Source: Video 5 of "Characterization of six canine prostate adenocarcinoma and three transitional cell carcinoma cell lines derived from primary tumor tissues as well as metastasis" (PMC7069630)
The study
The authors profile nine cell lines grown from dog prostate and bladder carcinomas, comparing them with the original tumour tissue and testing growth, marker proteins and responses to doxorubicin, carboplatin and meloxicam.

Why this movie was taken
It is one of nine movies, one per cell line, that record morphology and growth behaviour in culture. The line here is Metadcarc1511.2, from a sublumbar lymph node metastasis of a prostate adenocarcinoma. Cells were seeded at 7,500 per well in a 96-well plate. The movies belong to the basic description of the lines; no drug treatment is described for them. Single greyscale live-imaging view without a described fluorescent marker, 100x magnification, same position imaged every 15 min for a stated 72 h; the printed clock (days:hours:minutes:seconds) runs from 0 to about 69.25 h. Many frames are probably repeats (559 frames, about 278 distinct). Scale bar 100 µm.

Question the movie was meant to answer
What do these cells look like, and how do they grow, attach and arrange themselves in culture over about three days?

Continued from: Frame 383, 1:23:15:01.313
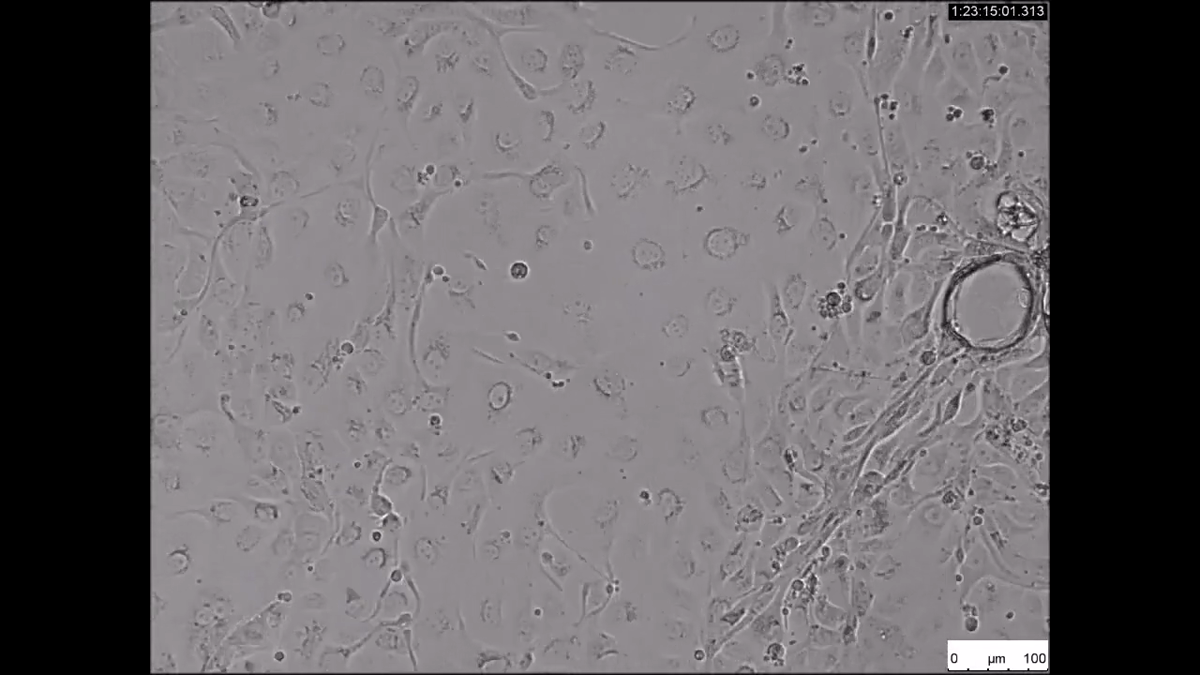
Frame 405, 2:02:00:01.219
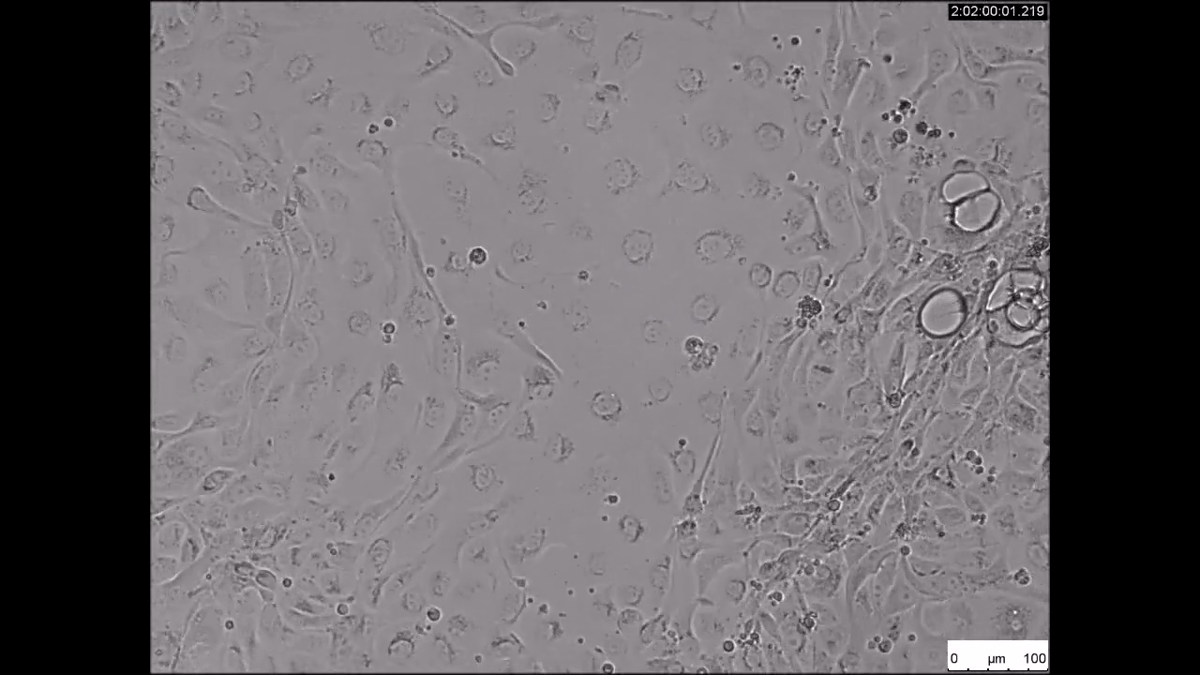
The rings now behave like soft, fluid-filled compartments that can empty and reorganise. The large ring held its width until about 47 h 45, then fell within about half an hour from roughly 90 to 50 µm across. It resealed as a clear, thinner-walled oval instead of blebbing, so fluid probably escaped through a leak, although a narrower plane of a tilting dome could look similar. I called the smaller ring failing too early: its bubbles cleared into one open chamber by about 48 h 15, and a new partition divides it from 49 h 15. Fusing vacuoles or shifting lumens could do this. A third, with an inner ring and spoke-like walls, is entering at the edge.

After the large ring shrank, the cord's long strands loosened into shorter, less continuous cells, consistent with lost tension, though the wider flow may also disperse them.

Two cells near the blebbed dead-cell cluster are in division. One rounds up against the cluster and becomes two small ringed cells by 48 h 45. The flat cell beside them has kept its bar-like plate, drifting with the tissue, for about three hours without separating, so its chromosomes may be slow to attach or align. Cells also crowd and align in the opposite lower corner.

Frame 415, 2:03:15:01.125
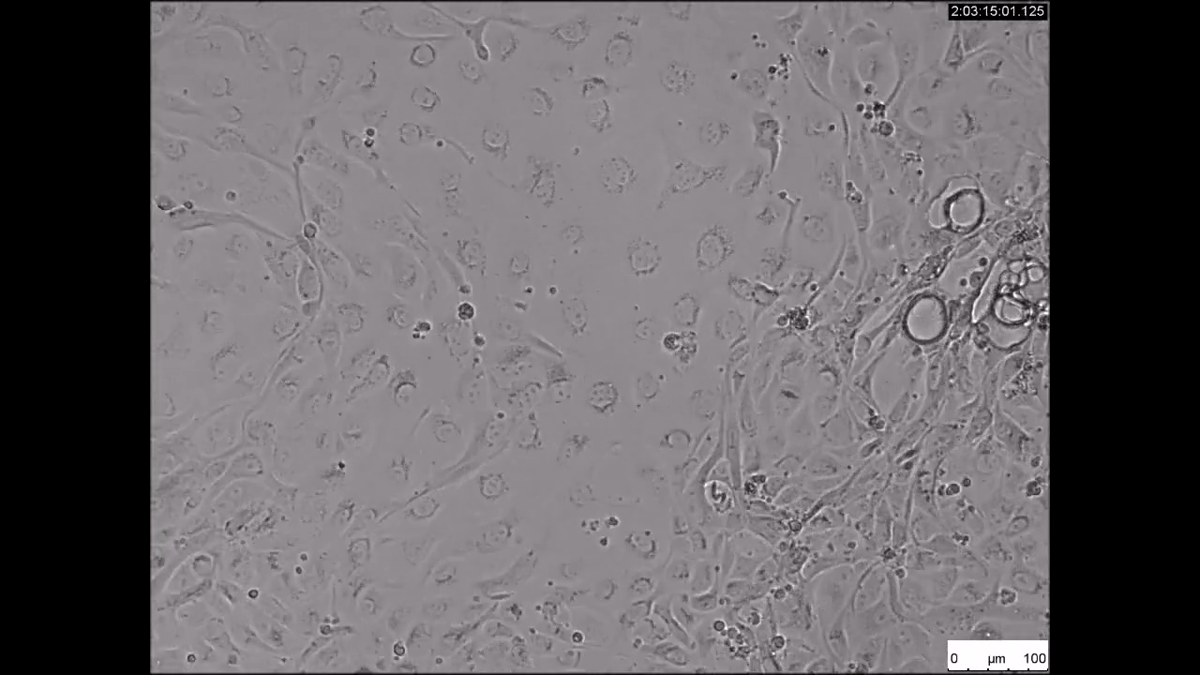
The clear compartments near the cord empty independently, which suggests each is separately sealed. In the partitioned ring, one chamber dwindles to a flap by about 51 h while its partner stays round and thick-walled, about 40 µm across. The once-large ring beside it keeps most of its reduced width, and the spoked third one rearranges its bubbles. Local leakage or fusion fits better than one general collapse.

I overstated the cord's loss of tension: its main strand still runs straight and continuous. Just beneath the ring, a lens-shaped clearing widens to about 50 µm between strands, probably as cells pull apart, although a very thin cell could cover it.

At the foot of the neighbouring spindle bundle, a granular clump becomes a clear oval with dark, curled contents from 50 h 15. Vacuolation of a dying cell or engulfment could produce this.

The flat cell's plate has now lasted about 4.5 h undivided. Other cells here go from a visible plate to two daughters within about half an hour, so this is a marked delay. In other cells, flattening keeps the spindle from reaching every chromosome and prolongs mitotic arrest (PMC7423972); being stretched thin may do the same here.

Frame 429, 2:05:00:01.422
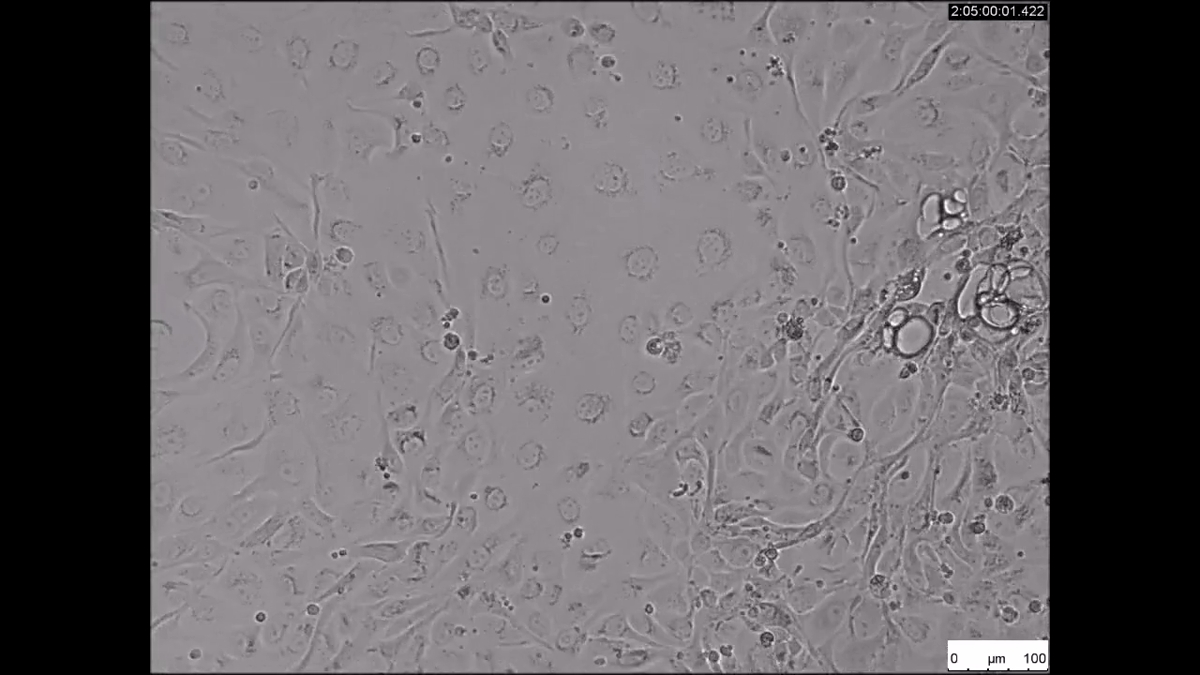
The cord is splitting lengthwise and its compartments keep reorganising. Below the ring, the two strands move apart over a space of at least 100 µm, while the lower strand bows toward the foot of the old spindle bundle. The blebbed dead-cell cluster barely shifts, so this is local movement. Faint, very flat cells lie in the space, so my "clearing" was probably not all bare: strands may be sliding over or around a thin layer. Weak lateral adhesion under uneven pulling could do this.

The thick-walled upper chamber shrank until about 52 h 15, briefly reopened, then became several bubbles by 52 h 45. The once-large ring instead gained a clear blister on its wall by about 52 h and a second soon after while staying round. Fluid may be leaking locally, or vacuoles may be forming in the wall.

The clear oval opened and its curled contents broke into beads, favouring dying remains. The delayed plate has now lasted more than six hours undivided. A cell in the upper flat layer shows the contrast: it drew in and had split into two by 51 h 30, within about half an hour.

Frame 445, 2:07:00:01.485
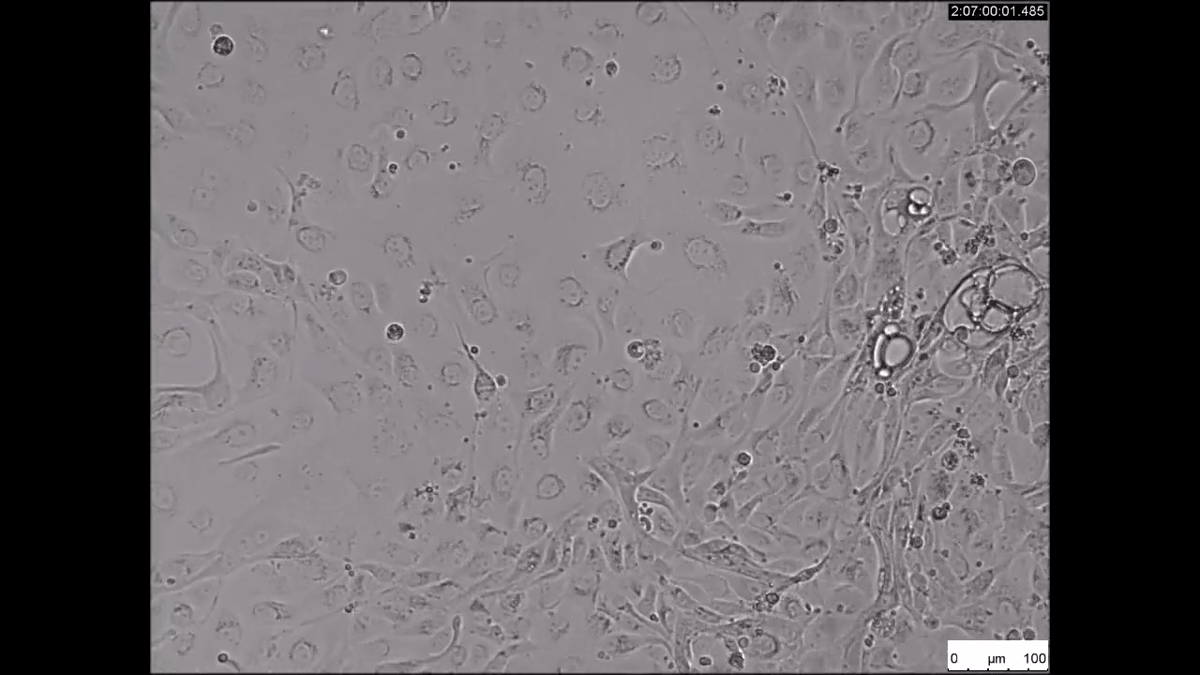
The cord is closing the split I described, so that separation was temporary, and its pull is being redirected. Between 53 h 30 and 54 h, the bowed lower strand lost its continuous link to the old spindle bundle. That bundle now ends in a free, tapered tip, while the strands beneath the ring swing toward a steeper line. A spindle cell hanging in the former space shows a bar across its middle at 54 h and pinches into two by 54 h 30, and by 55 h parallel elongated cells fill the space. Losing an attachment probably let contractile cells realign and neighbours slide in, with one division adding cells, though tissue flow could also narrow the gap.

The once-large ring's two blisters are replaced by one crescent along its wall by 54 h, as its main chamber narrows. Fluid may be moving between compartments, or vacuoles fusing. A dense, granular cell just above it breaks into bright vesicles, favouring vacuolation and probable death.

The flat cell with the long-lived plate drew in its margins by 54 h 30 and split into two at 55 h, about eight hours after the plate appeared. The mitosis was therefore delayed, not permanently arrested; whether the chromosomes were shared correctly cannot be seen.

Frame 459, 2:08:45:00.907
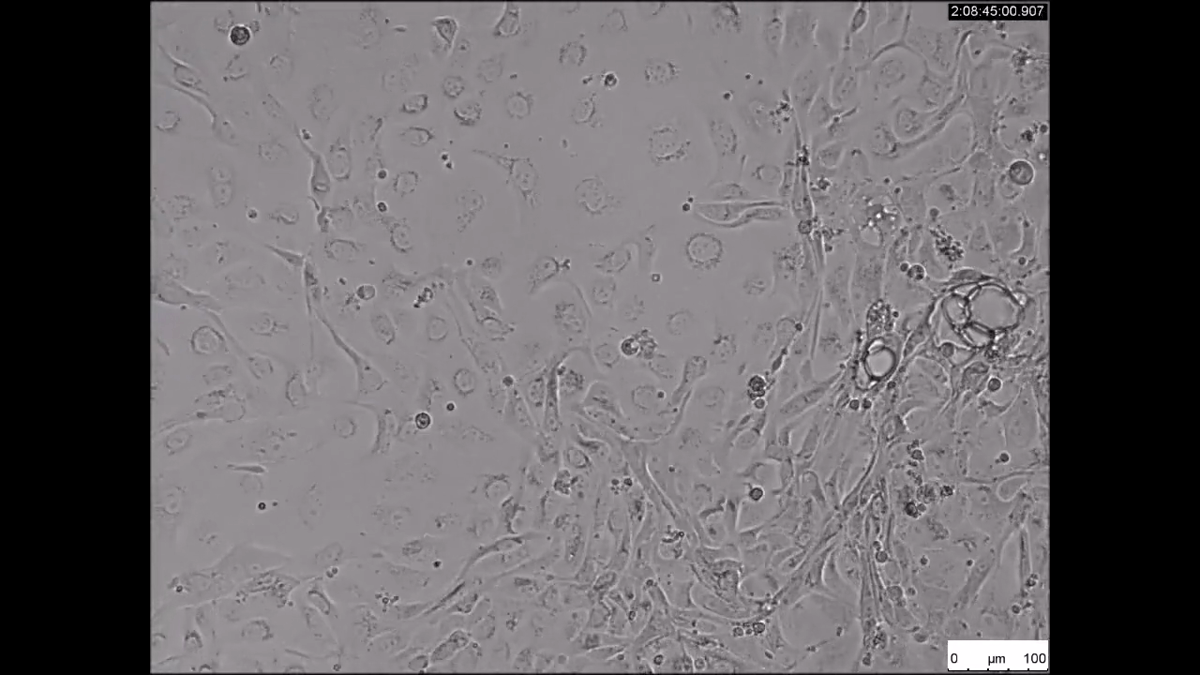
Alignment is spreading beyond the cord, as the elongated cells form new strands reaching into the flat layer. In the lower central crowd, cells that lay in a broad, shallow band swing steeper, and from about 55 h 45 spindle cells at its upper edge push or are pulled up among the flat cells. Beside the upper compartments, a thin process becomes a straight multicellular bundle, with two flat cells drawn out side by side against it. On the sparse side a chain of stretched cells also forms. Shared tension probably orients neighbours, although crowd flow could align them without pulling.

The compartments keep losing volume. The upper bubbles shrink to scattered bright vesicles by 56 h 30, and the once-large ring's crescent dwindles as its main chamber narrows further. The spoked ring's chambers meet along shared, foam-like walls, consistent with closed compartments pressing together.

I leaned too early towards death for the granular cell above the ring: it persists as a compact, vacuolated body. The two daughters of the delayed mitosis become separate, flattening cells by about 56 h, so both survive at least this long.

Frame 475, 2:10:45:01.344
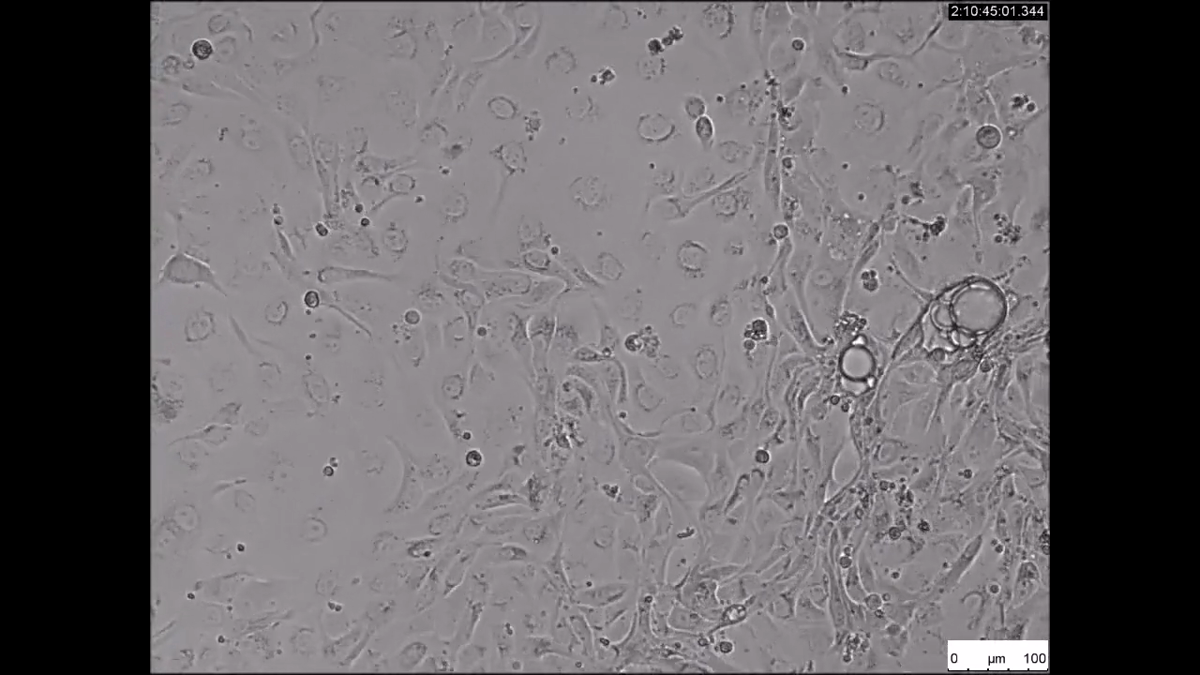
The compartments are reorganising from crowded, foam-like chambers into round, dominant ones, so I overstated their steady loss of volume. In the once-large ring, the crescent disappears by 57 h 45 and the main chamber turns from a narrow oval into a circle about 35 µm across, leaving small bright pockets at its ends. In the spoked ring, the biggest chamber also rounds up, reaching about 55 µm, while its neighbours are squeezed aside. Fusion or fluid transfer through a broken partition, with wall tension rounding the recipient, would explain this; tilting could contribute.

The newer strands are proving temporary. The sparse-side chain breaks up by 57 h 45, leaving one dark, granular cell rounded on a long trailing process, and the pair beside the upper bundle splays into branched shapes. Weak contacts probably give way under stretch.

Two cells divide. On the sparse side, a spindle cell with a bar across its middle at 57 h pinches into two by 57 h 15. In the flat layer above the rings, a spread cell narrows into a pear-shaped body at 58 h 15, constricts at 58 h 30 and is two touching bodies by 58 h 45.

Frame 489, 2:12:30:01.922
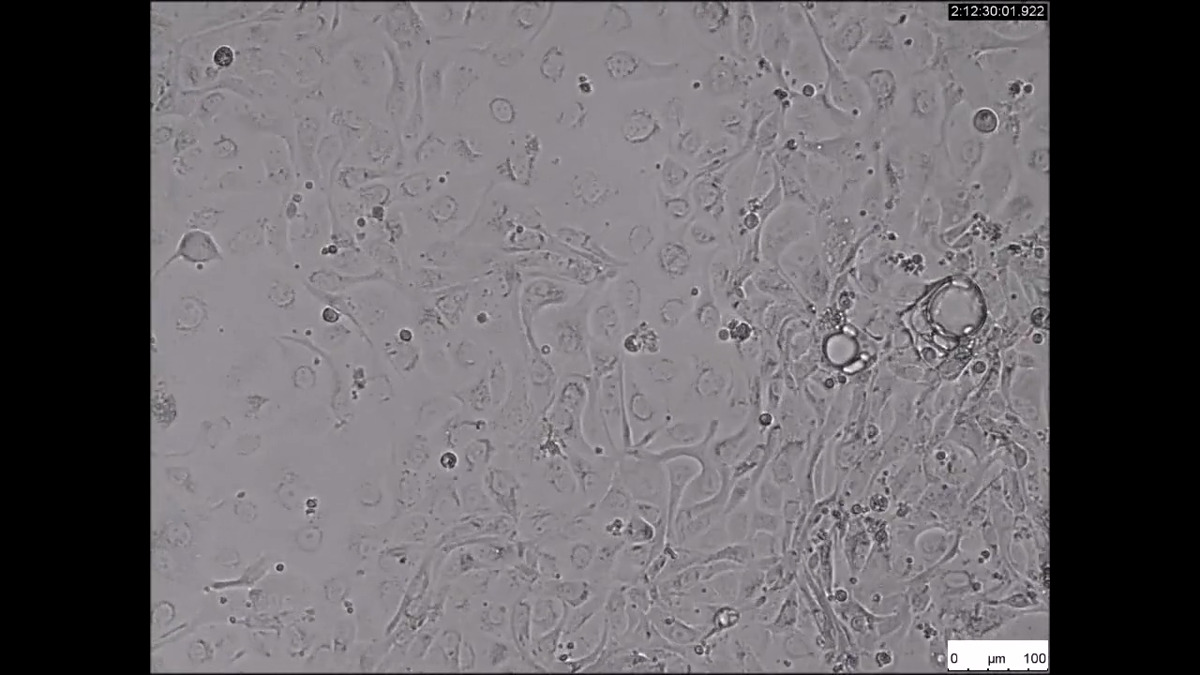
The network around the compartments is contracting locally while their chambers keep exchanging space. Both rings move about 20 µm inward without losing their round main chambers. The once-large ring's lower pocket grows into a wide blister by 59 h 30, so it is filling or fusing again, while the small chambers beside the spoked ring's main one become fewer and angular, as if drawn out between anchor points. Below them, the remaining lens-shaped opening narrows and fills with parallel elongated cells by 60 h 30, so neighbours again slide into the cord.

In the centre, a flat, broad cell draws its margins inward between 59 h and 60 h 15, becoming a branched cell with arched edges and a thin stalk. This probably reflects actomyosin contraction between fixed adhesions, although neighbours may also pull it.

The touching bodies above respread as two separate cells. One flattens by 59 h, the other loses its rounded edge by about 59 h 15, and both remain side by side, growing fainter as they thin. This is the usual sequel of cytokinesis and shows that a division here can vanish from view within an hour.

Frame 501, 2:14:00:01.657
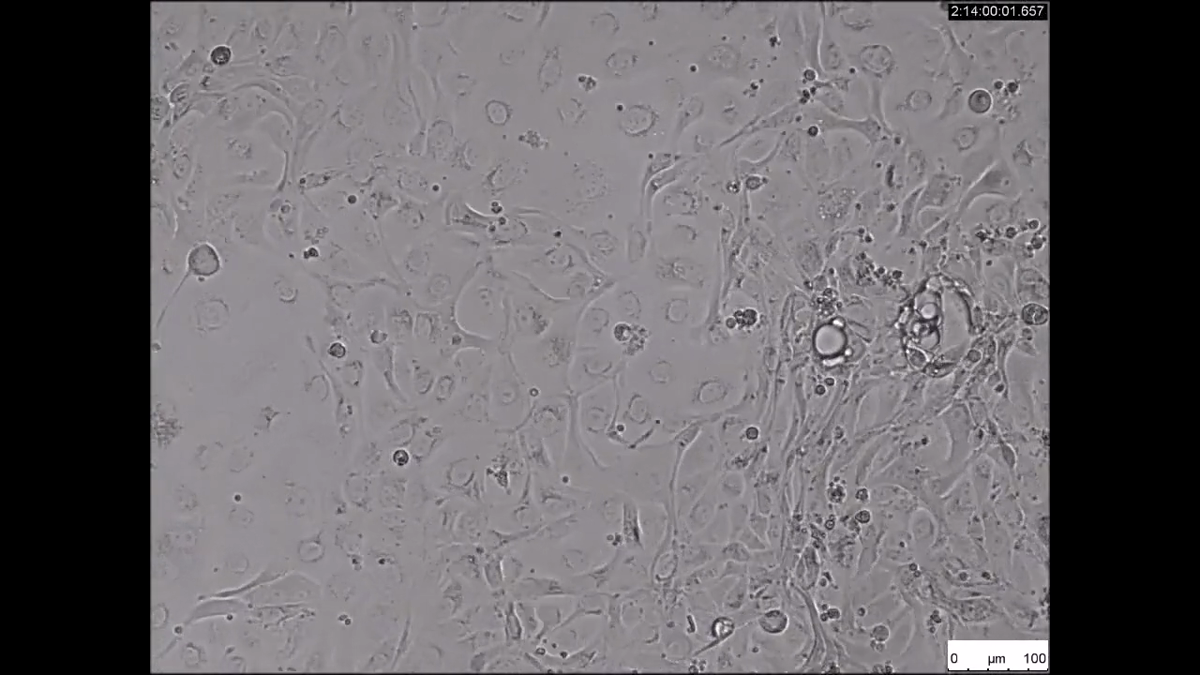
The spoked compartment loses its dominant chamber and repartitions, while its outer wall holds. The round main chamber is still whole at 60 h 45. By 61 h it is smaller and sits among angular chambers, and by 61 h 15 a broad oval space occupies the far side with a cluster of bubbles opposite. These bubbles then round into a stack within 45 min. A ruptured partition probably let fluid redistribute, so the rounding I described was temporary; folding or tilting walls remain possible. The neighbouring ring stays round, again supporting separately sealed compartments.

Below the rings, elongated cells pack into straighter parallel strands, consistent with sustained tension. The branched central cell continues withdrawing its arched margins and is drawn into a long, thin process. At the sparse margin a broad cell rounds up on a single tail, probably releasing its side adhesions; it is not the small granular cell left by the broken chain, which still shows no respreading.

In the lower crowd, a flat cell draws in from about 61 h and is a smooth, round body by 61 h 30. Because it rounds in place from a spread cell, mitosis is likely, though it has not divided yet.

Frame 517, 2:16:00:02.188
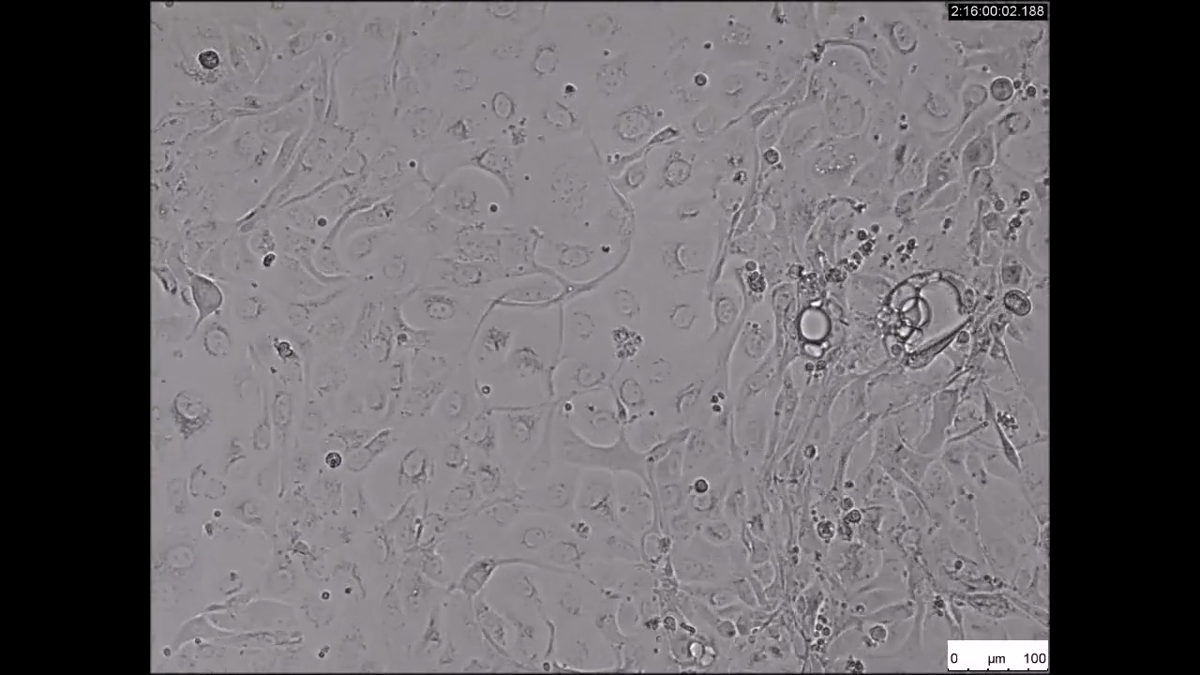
The spoked compartment is being reshaped by pulling on its wall. Elongated cells straighten and thicken along its lower side, and by about 63 h they form a taut chord where the wall had curved outward. The bubbles opposite then merge or refill, giving one large round chamber by 64 h, so partitions still turn over inside a lasting outer boundary.

In the flat layer, cells are drawing out into an open web. By 63 h a cell from above trails a thin process that meets the arched central cell, and by 64 h this is a continuous, curved strand. Contraction between sparse adhesions probably carves these arches, although overlap could mimic joining.

The broad sparse-margin cell becomes pear-shaped with processes at both ends by 64 h, so its rounding was reversible and it is probably respreading. The small granular cell nearby breaks into a blebbed clump, favouring death. Flat cells there move outward, carrying a dark body about 65 µm. The rounded cell in the lower crowd is still whole at 62 h 15, then is replaced at 62 h 30 by two smaller touching bodies, one of which soon spreads. Division is therefore likely, although the crowding hides the second daughter later.

